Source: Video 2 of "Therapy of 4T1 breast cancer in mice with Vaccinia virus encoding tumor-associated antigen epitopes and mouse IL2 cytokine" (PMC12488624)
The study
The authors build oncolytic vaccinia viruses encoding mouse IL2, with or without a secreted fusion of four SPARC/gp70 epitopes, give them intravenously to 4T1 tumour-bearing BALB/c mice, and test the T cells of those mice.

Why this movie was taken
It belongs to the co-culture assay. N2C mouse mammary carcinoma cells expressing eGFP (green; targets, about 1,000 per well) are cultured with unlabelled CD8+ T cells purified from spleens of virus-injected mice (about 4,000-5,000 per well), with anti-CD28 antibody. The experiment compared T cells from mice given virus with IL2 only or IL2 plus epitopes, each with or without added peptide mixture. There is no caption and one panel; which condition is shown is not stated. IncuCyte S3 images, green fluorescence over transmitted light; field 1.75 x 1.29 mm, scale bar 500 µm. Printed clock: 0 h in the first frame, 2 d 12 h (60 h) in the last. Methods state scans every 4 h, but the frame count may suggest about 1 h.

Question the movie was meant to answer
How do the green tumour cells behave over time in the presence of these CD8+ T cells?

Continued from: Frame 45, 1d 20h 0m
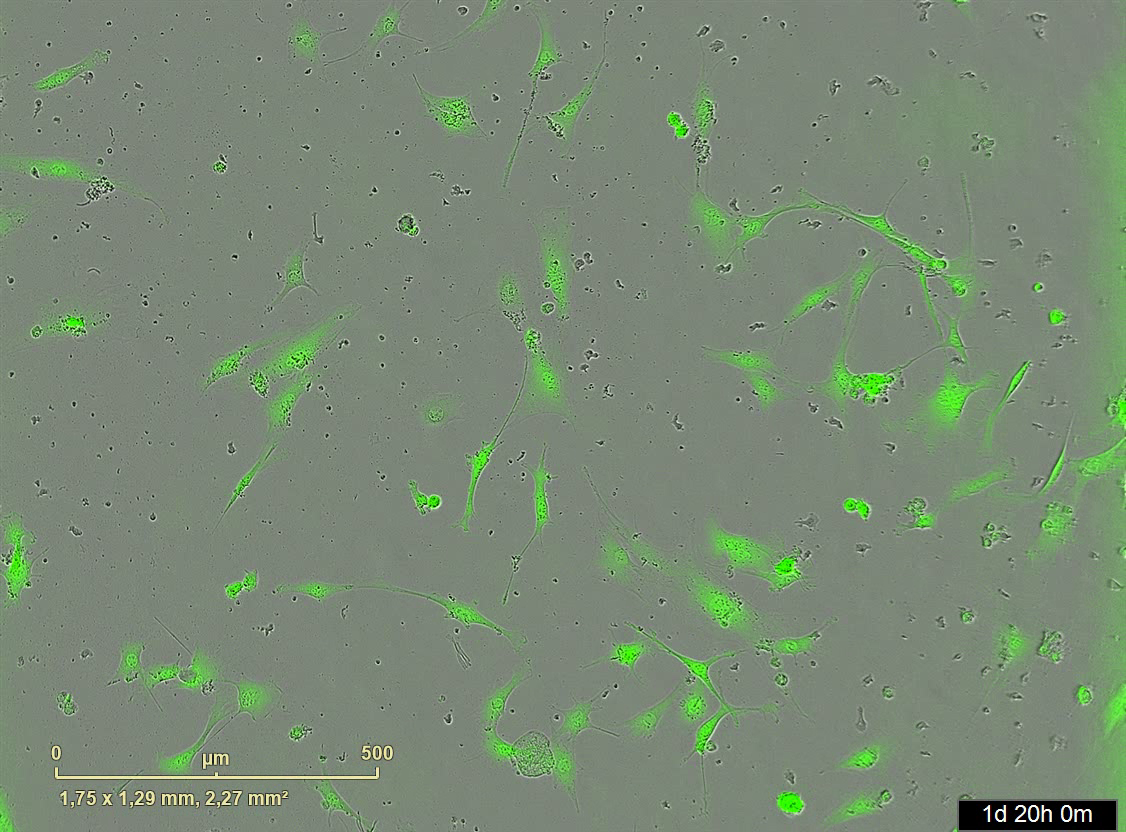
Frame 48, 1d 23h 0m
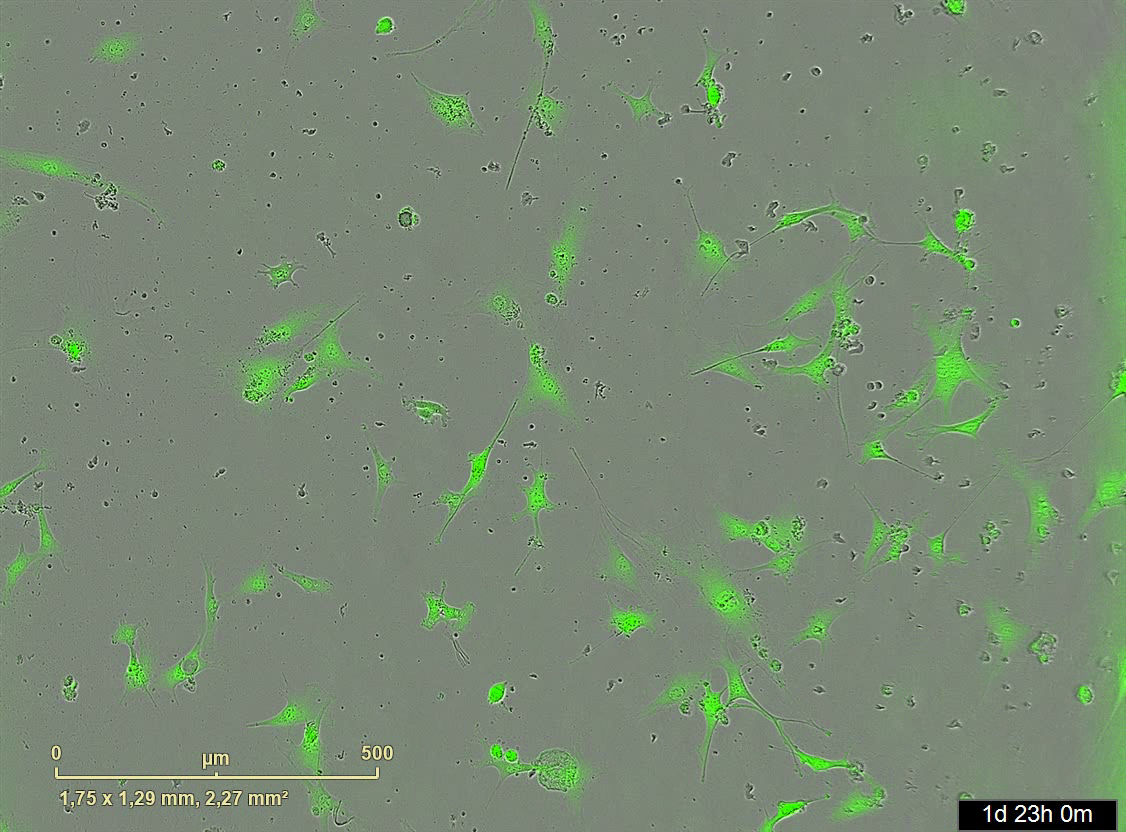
The N2C cells mostly divide and re-spread, so the wave of contraction at 44 h was largely proliferative and the CD8+ T cells are still not containing the survivors. Both unequal-looking left pairs become separate spread cells, favouring division over fragmentation. The broad lower-right cell born from the ovoid has two nuclei at 45 h and is two cells by 46 h, confirming its division. The bottom-edge sphere elongates, then probably splits. Left of the lower-middle group, a cell with a long process is a tight bright doublet at 46 h and two joined, spreading bodies by 47 h, probably sisters.

The heavily clump-covered right-hand target re-spreads by 45 h, so that clump again did not predict lysis. The upper-middle doublet also spreads, possibly as two cells.

Loss is limited. The isolated upper-right body is absent by 45 h, through lysis or detachment. Beside the lower-right cluster, the round member of the touching pair is an eGFP-poor ghost by 45 h while the pointed one stays bright, and a bright granule-covered cell gives way to granular bodies lying on its neighbours, probably partial lysis. Left of centre, a dim cell rounds at 46 h and looks granular by 47 h. Its fate is open, as is that of a blebbed upper-right body and new lower-middle spheres.

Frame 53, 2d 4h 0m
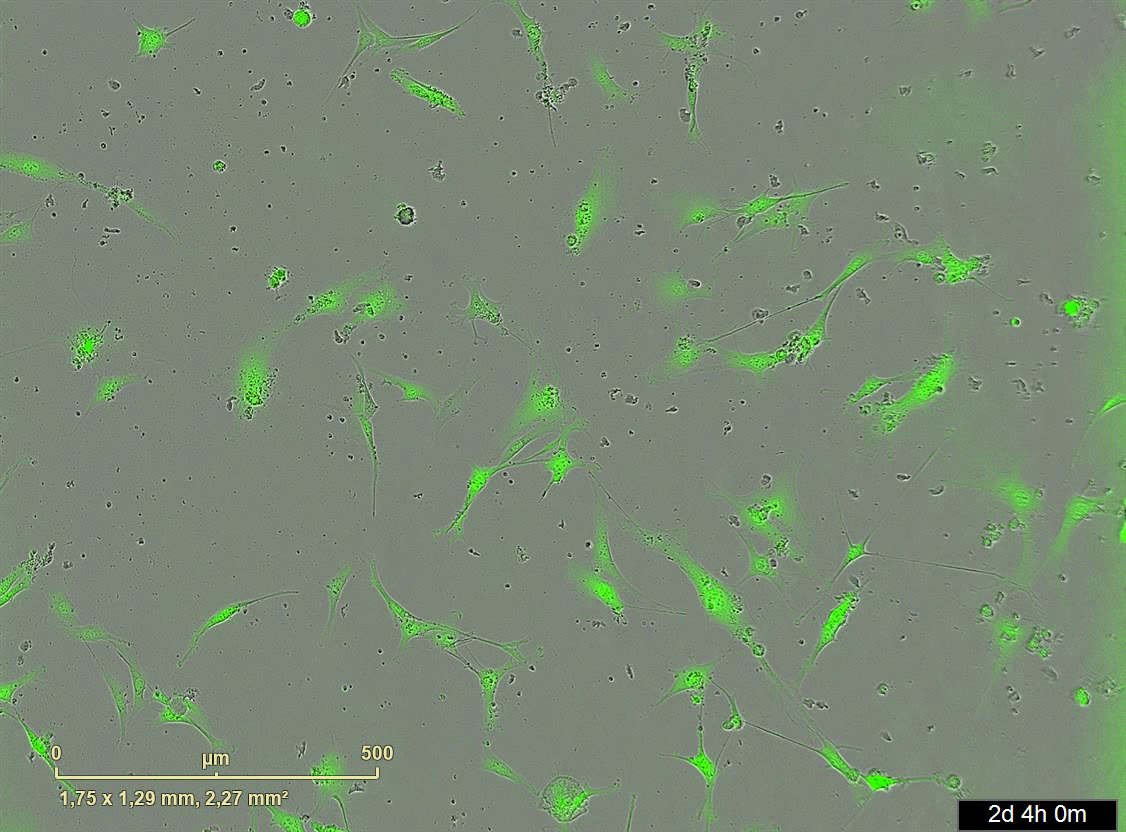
The N2C cells remain mainly proliferative, and CD8+ T-cell pressure still does not stop them completing the cycle. In the upper right, a spread cell rounds into a bright sphere by 48 h, is elongated and lobed at 49 h, and becomes two flattened, dimmer cells that move apart by 51 h. The mother's brightness falls as the daughters spread, supporting mitotic packing of eGFP. The lower-middle sphere also becomes a doublet at 48 h, then probably two spreading cells.

The granular cell left of centre is two star-shaped cells by 48 h, so its rounding and granularity were mitotic. On the left, the spiky cell shrinks into a sphere by 51 h and is two-lobed at 52 h, dividing or fragmenting with its eGFP retained. A clump-bearing target by the lower-right cluster contracts at 49 h; by 51 h a granule-laden cell there is spread and bright beside a neighbour, another contact without clear lysis.

Even so, counted eGFP bodies hold near 62, against about 66 at 41-44 h, so births no longer raise the total. Loss is seen on the right, where a spindle collapses to a bright knot at 50 h and is an eGFP-poor remnant by 51 h, probably rapid death of unknown cause. A clump-associated knot near the right edge is undecided.

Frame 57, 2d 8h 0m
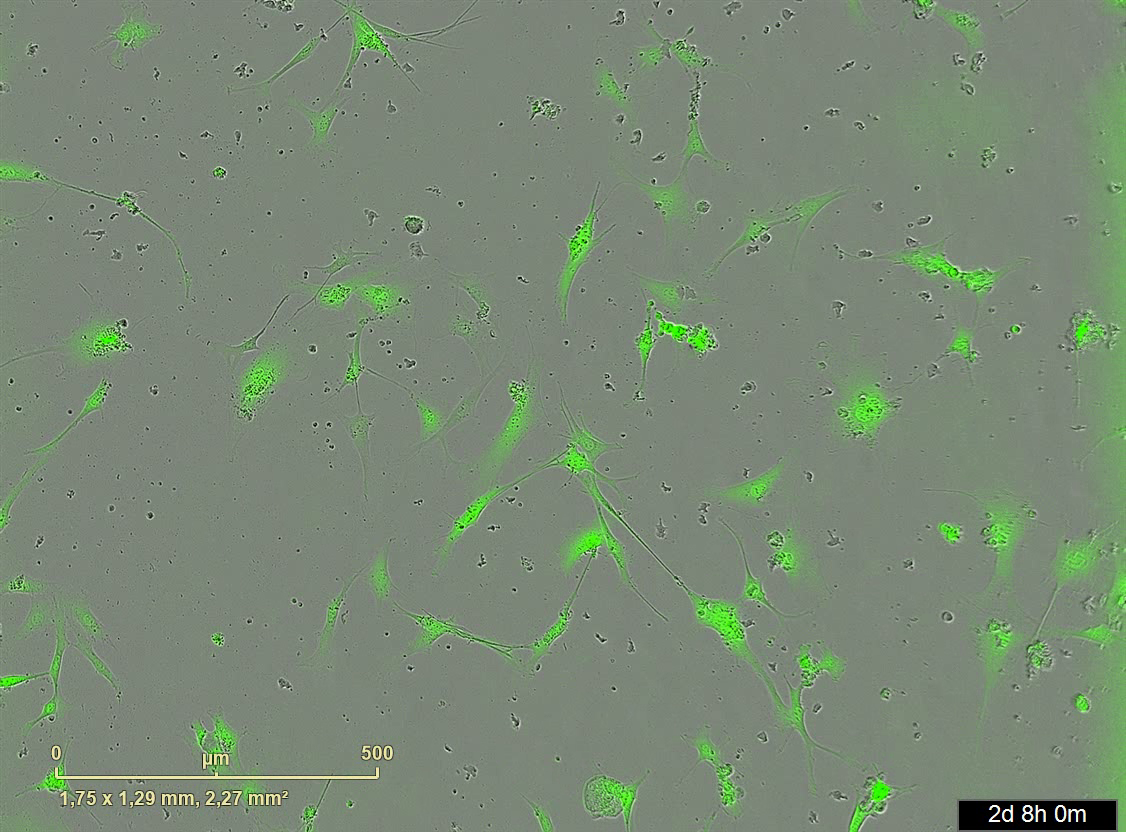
The N2C cells still divide and recover, but a new group collapse raises the possibility of local attack. In the upper right, two clump-associated targets linked by a beaded bridge stay spread until 55 h, then within an hour become a chain of bright lobes, while their neighbour narrows to a beaded spindle. All keep their eGFP, so early apoptosis, mitotic rounding or contractile pulling all remain possible. Just above, a cell contracts at 53 h and is a bright sphere at 54 h, then is lost by 55 h, with an eGFP-poor body nearby at 56 h, probably lysed. A stretched right-hand spindle also collapses, leaving a small bright knot.

Recovery continues elsewhere: the two-lobed body on the left becomes two slender daughters by 53 h that stay linked by a thin process as they spread, so it was dividing. In the lower middle, three touching cells contract together: one is a bright sphere at 54 h, all are lumpy at 55 h, and by 56 h a small spread cell lies beside a dimmer, granular mass. Part of that group survives and part probably died. Any CD8+ T-cell killing remains patchy, with no attacker identifiable.

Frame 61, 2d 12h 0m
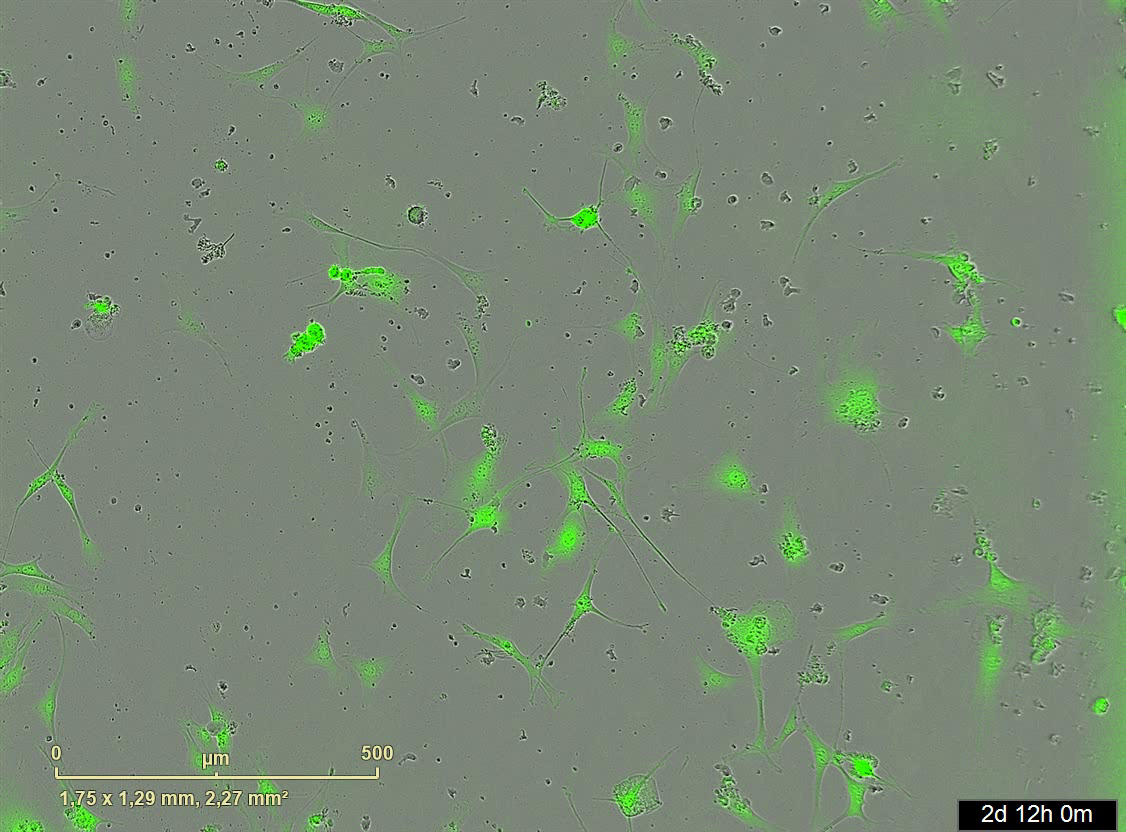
The N2C cells end the recording still spreading and cycling, but their number has slipped: counted eGFP bodies average about 56 over the last hours, against about 62 just before. Death, crowding together or crawling out of the field could each contribute. The chain of bright lobes loosens from 57 h; at least one spread cell emerges by 58 h, but a granular, partly bright clump of rounded bodies remains at 60 h, so the group shows survival and probable loss together. Nearby, a bright spindle rounds by 58 h and is sending out long processes again at 60 h.

Death is plain in places. The small right-hand knot is a granular ghost by 57 h, and a bright sphere farther down that side, present at 58-59 h, leaves granular, eGFP-poor material by 60 h, probably membrane rupture. On the left, a spread granule-laden cell collapses between 57 and 58 h into a large empty ghost with one small bright body attached, an abrupt membrane failure. Two other left-of-centre cells form bright lobes at the end, with fates unknown.

Unlabelled crawling bodies, probably T cells, are now more numerous, but with no identifiable synapse or T-cell-free control, these losses cannot be assigned to T-cell killing.

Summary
CD8+ T cells can kill targets whose peptide-MHC they recognise, using perforin, granzymes and cytokines. Here cytosolic eGFP reports intact N2C carcinoma cells: mitotic or contractile rounding makes it brighter, and membrane failure empties it. Through 7 h the cells mostly crawled and divided, with two early lysis-like losses. Deaths became clear from 10-12 h and came in a burst at 12-15 h, often as contraction, then a bright sphere, then an eGFP-poor ghost. Three targets around one upper-middle clump died by 19 h, but that clump stayed in place for the whole recording and may be dead material. Further losses eroded the lower-right cluster by 22-25 h, yet division continued throughout and dominated at 26-29 h and 34-47 h. Many alarming contractions resolved as daughters, sometimes hours later. Counted eGFP bodies stayed near 45 for the first day, rose to about 66 at 41-44 h, and fell to about 56 by the end. Meanwhile larger, irregular, moving unlabelled bodies rose from about 14 to about 66 per frame, probably activated CD8+ T cells. So the tumour cells were not eliminated, but their growth was slow and finally reversed slightly.

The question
The tumour cells survive, migrate and divide while some die throughout; they are not cleared. The movie answers the behavioural question clearly, but only partly shows how T cells contribute. Loss is best seen at 10-11 h, 12-16 h, 19-25 h and 57-60 h; division at 0-4 h, 20-22 h, 38-42 h and 48-51 h; persistence at 42 h and 60 h. Probable T cells touch some targets that then collapse, as near the right edge at 28-31 h, but others survive contact. In other solid-tumour models most single T-cell contacts are also survived, and death follows several hits close together (PMC8410835). The movie does not show that CD8+ T cells caused the deaths: they are unlabelled and no synapse is identifiable. Without a T-cell-free well or a stated condition, neither killing efficiency nor the effect of epitopes or peptide can be judged.

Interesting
Frequent division gives little net increase: the count is flat for a day, rises by almost half, then dips. Death, detachment and migration out of the field could balance births, or interferon-gamma could slow cycling. Touching cells can merge in the count, so the trend is firmer than the numbers. Lineage tracking with a death dye, with and without T cells and interferon-gamma blockade, would test it.

The unlabelled bodies grow in size and number of moving forms as the tumour count levels off. Activation and expansion of T cells would explain this, although fragments of dead tumour cells may add to the count. I am moderately confident of the trend, less of the identity. Labelled T cells with a division dye would settle it.

Some tumour cells seem to take in others. Left of centre, a collapsed daughter disappears into its neighbour at 14-17 h, and a lower-left cell divides while carrying a large pale round inclusion. Breast cancer cells made senescent by drug treatment are known to engulf neighbours inside a large vacuole (PMC10669708); whether that happens here is a guess. Such engulfment would hide deaths from a count of ghosts. A membrane label and a lysosome dye would test it.

